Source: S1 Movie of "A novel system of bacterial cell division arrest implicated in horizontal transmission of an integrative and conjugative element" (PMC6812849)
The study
The authors examine two proteins, ParA and Shi, encoded by the mobile DNA element ICEclc. They express them from a plasmid in the bacterium Pseudomonas putida, follow fluorescent fusions, and measure growth of single cells by time-lapse microscopy.

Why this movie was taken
It is the condition without inducer, to be compared with a companion movie with IPTG. The cells are P. putida UWC1 carrying pME-parA-mcherry-shi-egfp, which encodes ParA-mCherry and Shi-eGFP under an IPTG-inducible promoter; here no IPTG was added. Cells sit on a 1% agarose pad of minimal medium with fructose in a closed chamber at 30°C. The experiments recorded phase contrast, eGFP and mCherry; the frames here are a single greyscale panel that looks like phase contrast (cells dark), with no fluorescence colour shown. Frames are 20 min apart; 37 frames. The printed clock runs from 00:00:00 to 00:12:00, which fits days:hours:minutes, so about 12 h. Scale bar 5 µm.

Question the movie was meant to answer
How do individual cells elongate and divide over time when the two proteins are not induced?

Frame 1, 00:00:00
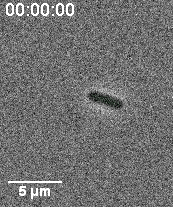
A single rod-shaped *Pseudomonas putida* cell is the founder of a possible lineage here, about 3.3 µm long and 1 µm wide, lying alone on fructose agarose. Such a rod normally grows by inserting new peptidoglycan along its side walls, guided by MreB, while it copies and segregates its chromosome. FtsZ then assembles at midcell and the division machinery builds a septum, yielding two similar daughters.

The plasmid adds ParA-mCherry and Shi-eGFP, both from ICEclc. ParA proteins are typically ATPases that bind DNA and help partition it. Earlier work on ICEclc found that cells prepared to transfer the element divide only a few times and then arrest, and blamed *shi* and *parA* (PMC4063739). Without IPTG the promoter should be largely repressed, so this movie tests whether plasmid-bearing cells elongate and divide normally at baseline. A very weak signal in the eGFP channel fills the cell outline and not the agarose, so it belongs to the cell: either slight leakage of Shi-eGFP or autofluorescence, which this movie cannot separate. No mCherry signal is detectable.

At time zero the cell looks intact: uniformly dark in phase contrast, so its cytoplasm is dense and it has not lysed. I see no clear midcell constriction, so septation is not visibly under way. One frame cannot show whether it is growing or still in lag after transfer to the pad.

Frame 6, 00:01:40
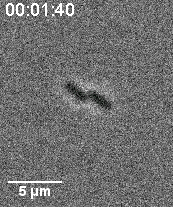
The founder has completed a near-symmetrical division at midcell, or is at the last step of it, so this plasmid-bearing cell grows and divides without inducer. It was already lengthening by the second time point, which argues against a long lag, and it stretched from about 3.4 to 4.9 µm over 80 min at nearly constant width, as expected from side-wall growth. That rate corresponds to a length doubling of roughly 2.5 h, a rough estimate given the blurred poles.

A waist is faint at 60 min and clear by 80 min. By 100 min two rods of about 2.5 µm each have turned and offset at the junction. FtsZ-directed septation is probably followed by amidases cutting the shared septal wall, letting the growing daughters pivot against the agarose. A thin bridge may persist, and phase contrast cannot show whether their cytoplasms are sealed.

The equal halves suggest normal septum placement, but chromosome segregation is not visible.

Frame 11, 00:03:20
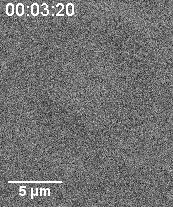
The two daughters have finished separating and keep growing. From 01:40 to 02:20 each rod lengthens by roughly a fifth, close to the founder's rate, yet the pair's overall span does not increase, because their new poles slide past each other and the rods come to lie partly side by side. This settles the earlier doubt: poles still joined by a substantial septum could hardly overlap like this. Probably each elongating cell pushes against its sister and the agarose, and once the septal link is cut, sliding relieves that push. In other rod-shaped bacteria, the same behaviour turns short chains into compact microcolonies.

From 02:40 to 03:20 neither cell can be resolved. Both rods and their halos vanish within one interval, leaving only a vague brightening at first, so focus loss is more likely than death; simultaneous lysis would probably leave ghosts or debris. Displacement remains possible. Growth and division after 02:20 are therefore unknown.

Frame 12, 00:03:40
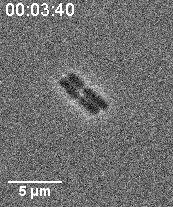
Both daughters survived and kept growing while they were out of view, and each is now dividing, or has just divided. They reappear as two dense, parallel rods, so the gap from 02:40 to 03:20 was focus loss, and lysis can be ruled out.

Each rod is now about 4.3 µm long, up from roughly 2.5 µm at 01:40. That again gives a length doubling near 2.5 h, so growth probably never paused. The sisters' waists lie almost side by side, with a small bright gap between them where both cells have narrowed. One sister splits nearly at its middle, into segments of about 2 µm each. The other splits off-centre, into a short segment of about 1.6-1.8 µm and a long one of about 2.5 µm, so the septum was probably misplaced somewhat or the two ends grew unequally. The sisters are nonetheless close to synchronous, as expected after an equal first division.

The sisters have also gone from partial overlap to lying nearly flush, so the sliding continued unseen. Whether the septa are sealed is unresolved. Two generations of division suggest that any leaky ParA-Shi expression is not blocking the cell cycle so far.

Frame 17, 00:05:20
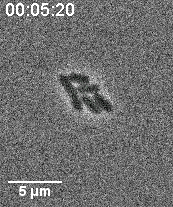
The four granddaughters have separated, but only two of them are growing. One lengthens from about 2.1 µm at 03:40 to 3.5 µm, another from about 2.5 to 3.7 µm by 05:00, a doubling time of roughly 2.2-2.5 h like the founder's. The other two, one from each sister, stay near 1.8 and 1.9 µm throughout. They are as dark as their relatives, so they look intact. Slow growth or a pause after division would explain this; tilt could hide some length, but hardly in both cells at once.

The longest rod now appears to be dividing, giving a probable fifth cell. Nearly straight at about 3.7 µm at 05:00, it is sharply kinked near midcell by 05:20 into halves of roughly 2 µm, one swung outward. A stiff rod would hardly fold so abruptly, so sudden release at a septum fits better than bending.

From 04:20 the pair at one end splays apart like a hinge, and by 05:00 the rods lie at clearly different angles, so the septa that looked unfinished have been cut. Elongation in a crowded cluster probably drives this pivoting, with cell poles levering against neighbours and agarose.

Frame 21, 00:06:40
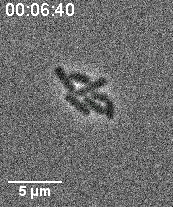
The microcolony keeps dividing without inducer, going from five probable cells to six clear ones, perhaps seven. The long undivided rod from the last note, about 3.5 µm, narrows at midcell by 05:40. Its halves slip out of line by 06:00 and lie clearly apart by 06:40, each about 2.6 µm, so this is another near-symmetrical division. The halves of the earlier kinked rod have also swung apart, supporting division over bending.

One of those halves lengthens from about 2.3 to 3.3 µm in 80 min, near the founder's rate, then turns sharply at its middle between 06:20 and 06:40. It may be dividing again, though growth squeezing it against its neighbours could also buckle it.

Division now seems to occur at shorter lengths than the founder's 4.9 µm, possibly as cells adapt to fructose. The two short granddaughters have still not lengthened, at about 1.7 and 1.9 µm three hours after their birth, longer than a whole cycle of their relatives. Both stay dense, so they are probably arrested or growing extremely slowly, and every birth so far comes from the other two.

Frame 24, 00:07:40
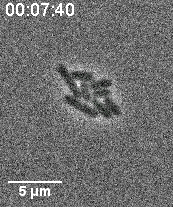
The microcolony now holds about eight cells, because two more rods have divided without inducer. The sharply turned rod was dividing: it stays joined through 07:20, then its halves, each near 2 µm, come apart and one swings inward by 07:40, which makes simple buckling unlikely. A second rod, straight and about 3.2 µm long at 07:00, breaks into two misaligned segments by 07:20. Growth in the crowded cluster probably loads these junctions, so each pivots abruptly once its septum is cut. The inner segment is faint, perhaps because it is tilted or slightly out of focus.

Two outer rods lengthen from about 2.6 to 3.2–3.3 µm without a clear waist, near their relatives' division length. The two short granddaughters remain near 1.8 and 1.9 µm, four hours after birth, so the difference is no longer one of synchrony.

The eight cells are therefore two that do not grow and six descended from their two growing relatives. In that growing part two cells became six in about 3 h 40 min, a doubling near 2.3 h, which fits the measured elongation. Division keeps pace with growth there, with no sign of filamentation.

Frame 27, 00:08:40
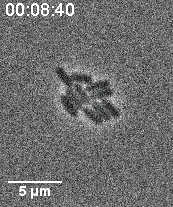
The microcolony has gained two more cells without inducer, reaching about ten, because the two long outer rods have each divided near midcell. Both are still unbroken at 08:00, at roughly 3.4–3.6 µm, but by 08:20 each has split into segments of about 2 µm. They were therefore growing toward division length at 07:40, not stalled.

The separation is again abrupt. One rod's halves open a clear gap and turn to different angles, while the other's inner half shifts into the crowded centre, where it is faint and hard to trace. Stored growth pressure probably drives these swings once the septum is cut, and the pivoting lets cells pack side by side: three now lie parallel at one edge, and the colony becomes rounder with little gain in its longest span.

The short upper cell is still about 1.8 µm long, and the middle one of the three parallel rods, the other short granddaughter, is also unchanged. Five hours without lengthening is about two cycles of their relatives, so arrest or near-arrest fits better than tilt. The other cells change little, consistent with recent births.

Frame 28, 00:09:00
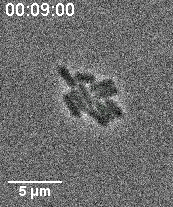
No new division is clear in this interval. The microcolony stays at about ten cells, which are mostly recent products of division and are probably elongating and packing together before the next round. At a doubling time near 2.5 h, a 2 µm rod should gain only about 0.2 µm in 20 min, close to what these blurred poles allow me to measure, so the lack of obvious lengthening does not mean growth has stopped.

The clearest change is at the upper edge, where two rods that met almost pole to pole now have a visible gap between them. The right-hand pair and the parallel rods below press into tighter blocks, so their boundaries are harder to follow. Growth pressure probably drives this rearrangement, since the whole cluster's slight shift could be stage drift but would not change spacing between neighbours.

The faint inner rod is easier to trace, at roughly 2.5 µm, and lies nearly in line with a lower rod. Its low contrast still fits tilt or defocus, and its ends are uncertain.

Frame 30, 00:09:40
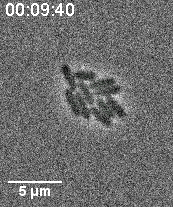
The microcolony is elongating and repacking between rounds of division, with still about ten cells and no clear new birth since 09:00. The rod projecting at the upper-left edge shows growth best, lengthening by about a tenth in 40 min to roughly 2.4 µm. That is slightly below the 20% gain expected for a 2.5 h doubling time, but within the uncertainty of these poles. It also swings toward the left-hand pair and now looks faintly bent near its middle, which could be early constriction or pressure from its neighbours.

Neighbours are sliding lengthwise. The inner rod of the left-hand pair pushes its pole out at the lower edge, where there was a gap, and the right-hand pair becomes more staggered. Elongation against neighbours and agarose probably drives this shear.

A gap now separates the faint central rod from the lower one, leaving it near 2 µm, so my earlier 2.5 µm probably included part of a neighbour. The short upper cell is turned by its neighbours' movement but stays near 1.7 µm, as it has for about six hours, so it is carried along without contributing growth. The other short cell, in the lower-right block, is also no longer than at birth.

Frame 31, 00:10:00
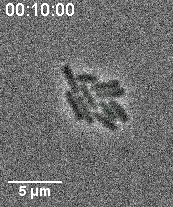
The microcolony is still elongating between divisions: its ten cells are all accounted for, with no new septum or separation, and its longest span grows slightly, to about 7.5 µm. Growth directed along the rods' long axes, many of which now run roughly parallel, would stretch the colony this way. Slightly sharper focus also makes the rods look thinner and better separated, so not every new gap reflects movement.

The projecting upper-left rod reaches roughly 2.6 µm and looks straighter. The faint bend I noted at 09:40 was therefore more likely pressure from neighbours than early constriction. The lowest rod extends its outer pole and measures about 2.4 µm, although its earlier boundary was blurred. The short upper cell now looks gently arched between its neighbours but is no longer than before, and the short cell in the lower-right block is also unchanged, so growth is confined to the other eight.

Most of those rods remain below the 3.2–3.6 µm at which recent relatives divided, which fits the absence of new births.

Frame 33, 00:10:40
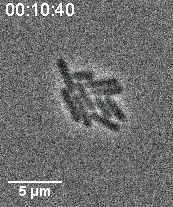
The microcolony is still elongating between divisions, with about ten cells and no new separation, so several rods should be nearing their next septation. The projecting upper-left rod lengthens from about 2.6 to 3.0 µm, the outermost left rod from about 2.8 to 3.2 µm and the lowest rod from about 2.4 to 2.8 µm. Gains of about 15% in 40 min correspond to a doubling near 3 h. That is somewhat slower than the 2.2-2.5 h of the early granddaughters, though pole blur leaves room for no change. The outer rod at the lower right grows more slowly still, from about 1.8 µm soon after its birth to 2.3-2.6 µm three hours later. None shows a convincing waist yet.

The colony stretches from about 7.5 to 8.4 µm along its longest axis, because two of these rods push their outer poles away from opposite ends.

The short upper cell straightens but stays near 1.7 µm, its length since about 05:00. The short cell in the lower-right block behaves the same way. Seven hours without growth, while both remain dense, means arrest or near-arrest in two of the four granddaughters. Both carry a stronger eGFP-channel signal than the outer growing rods, by about two to five times, although still very weak. Leaky Shi-eGFP, autofluorescence, or simple lack of dilution by growth could each explain that.

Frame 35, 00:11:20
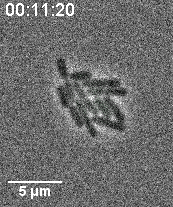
The microcolony has resumed dividing without inducer, and two left-side rods splitting brings it to about twelve visible cells. The outermost left rod reaches roughly 3.7 µm and is still continuous at 11:00. By 11:20 it has become two offset segments of about 2 µm. The projecting upper-left rod, about 3 µm long and unbroken at 11:00, also parts: its outer half, near 1.8 µm, swings outward, while the inner half shifts toward the neighbouring rods, where its end is hard to trace. Septation was therefore probably already under way at 11:00 without a waist deep enough to see. The sudden pivots again suggest growth pressure released as the septa are cut.

Elsewhere rods elongate and shear: one pushes its pole farther out below, and the right-hand pair becomes staggered. The upper and lower rods of that pair reach about 3.2 and 3.6 µm, so both are near division.

The two short granddaughters remain unchanged. Twelve cells by 11:20 imply an average doubling nearer 3.2 h, slower than the early elongation rate. These two non-dividing cells account for part of that, and slower elongation of some later rods for more. Hidden cells in the crowded centre may add to it.

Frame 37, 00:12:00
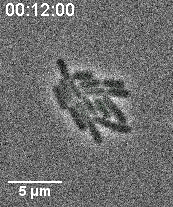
The microcolony is still dividing without inducer at the end of the movie, with about 14 cells and perhaps 15, because both rods of the right-hand pair have divided. The lower rod, about 3.6 µm long at 11:20, shows a gap near its middle by 11:40, leaving a dark outer half and a fainter inner half that is probably tilted or out of focus. The upper rod, about 3.2 µm long and unbroken at 11:20, begins to fade near its middle by 11:40 and is cut by 12:00 into two halves of about 1.9 µm. Both pairs of halves stay nearly in line, so septal release need not produce a sudden pivot.

The lowest rod reaches roughly 3.3 µm and slides past the rod whose pole it met, probably nearing division. The short upper cell and the short cell in the lower-right block are still no longer than at 03:40, so they are two clear exceptions to repeated growth.

The count gives an average doubling of just over 3 h. No rod filaments or visibly lyses, so repeated division is possible without inducer. Both non-growing cells, however, carry a stronger eGFP-channel signal than the outer growing rods. Leaky Shi-eGFP slowing these two is thus possible, but a non-growing cell would also dilute any fluorescence less, so the cause is unresolved.

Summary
*P. putida* rods elongate at nearly constant width, probably by side-wall insertion, then divide, presumably through FtsZ-directed septation. Without IPTG, ParA-mCherry and Shi-eGFP should be largely repressed. No mCherry signal is detectable, and only a very weak eGFP-channel signal follows the cells; in the founder it halves during the first 80 min.

The founder grew from about 3.3 to 4.9 µm and divided near 01:40. Its daughters slid side by side and grew through the focus loss at 02:40-03:20. At 03:40 both, about 4.3 µm long, were dividing nearly in step, one of them off-centre. From then on the lineage split: one granddaughter from each sister kept growing and dividing, while the other two stayed near 1.7-1.9 µm until the end. The colony reached about eight cells at 07:40 and ten at 08:40, then mainly elongated and repacked until about 11:00. Divisions resumed, giving about twelve cells at 11:20 and about 14 at 12:00. As septa were cut, daughters often pivoted apart, probably under growth pressure, and packed into a compact microcolony.

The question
The movie answers the question for most of this one lineage. Uninduced cells elongate and mostly divide near midcell, repeatedly and without filamentation or visible lysis, but two of the four granddaughters do not grow. The founder's growth to 01:40, the twin septations at 03:40, and the births at 05:20-08:40 and 11:00-12:00 show the dividing part best. Early rods double in length in about 2.2-2.5 h and several later ones in about 2.5-3.5 h; cell number doubled in just over 3 h on average.

Rates for every cell cannot be given: there is one founder, two daughters were out of view for about an hour, and later central cells overlap. In the companion IPTG movie both signals become strong, with the eGFP-channel peak roughly nine times the one here at 12 h if the display scaling is the same, and many rods lie side by side as longer cells. One colony per condition cannot give a rate comparison.

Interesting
1. Two granddaughters, one from each sister, stayed near 1.7-1.9 µm for more than eight hours while their relatives divided two or three times. Both remained dense and intact. Arrest or near-arrest is likely; confidence is high for the short upper cell and moderate for the one in the crowded lower-right block. Both show an eGFP-channel signal about two to five times that of outer growing rods. Leaky Shi-eGFP is one explanation, in line with the arrest attributed to *shi* and *parA* in ICEclc transfer-competent cells (PMC4063739), but autofluorescence, lack of dilution or inherited damage are others. Quantified fluorescence, a viability dye and a plasmid-free control would help.

2. Multiplication slows. Excluding those two cells, the growing part went from two to eight between 03:40 and 08:20, then only to about twelve by 12:00. Some later rods lengthen more slowly, one doubling in roughly six hours. Crowding, oxygen or nutrient limits are possible, and hidden central cells could explain some of it, so confidence is moderate. Confocal membrane imaging and perfused pads would test this.

3. Cells divide at shorter lengths, falling from 4.3-4.9 to about 3.0-3.8 µm. This could reflect adjustment of cell size to fructose after transfer. Confidence is moderate, since tilt and focus affect length. Tracking birth and division lengths in many lineages, with founders pre-grown on fructose, would test it.

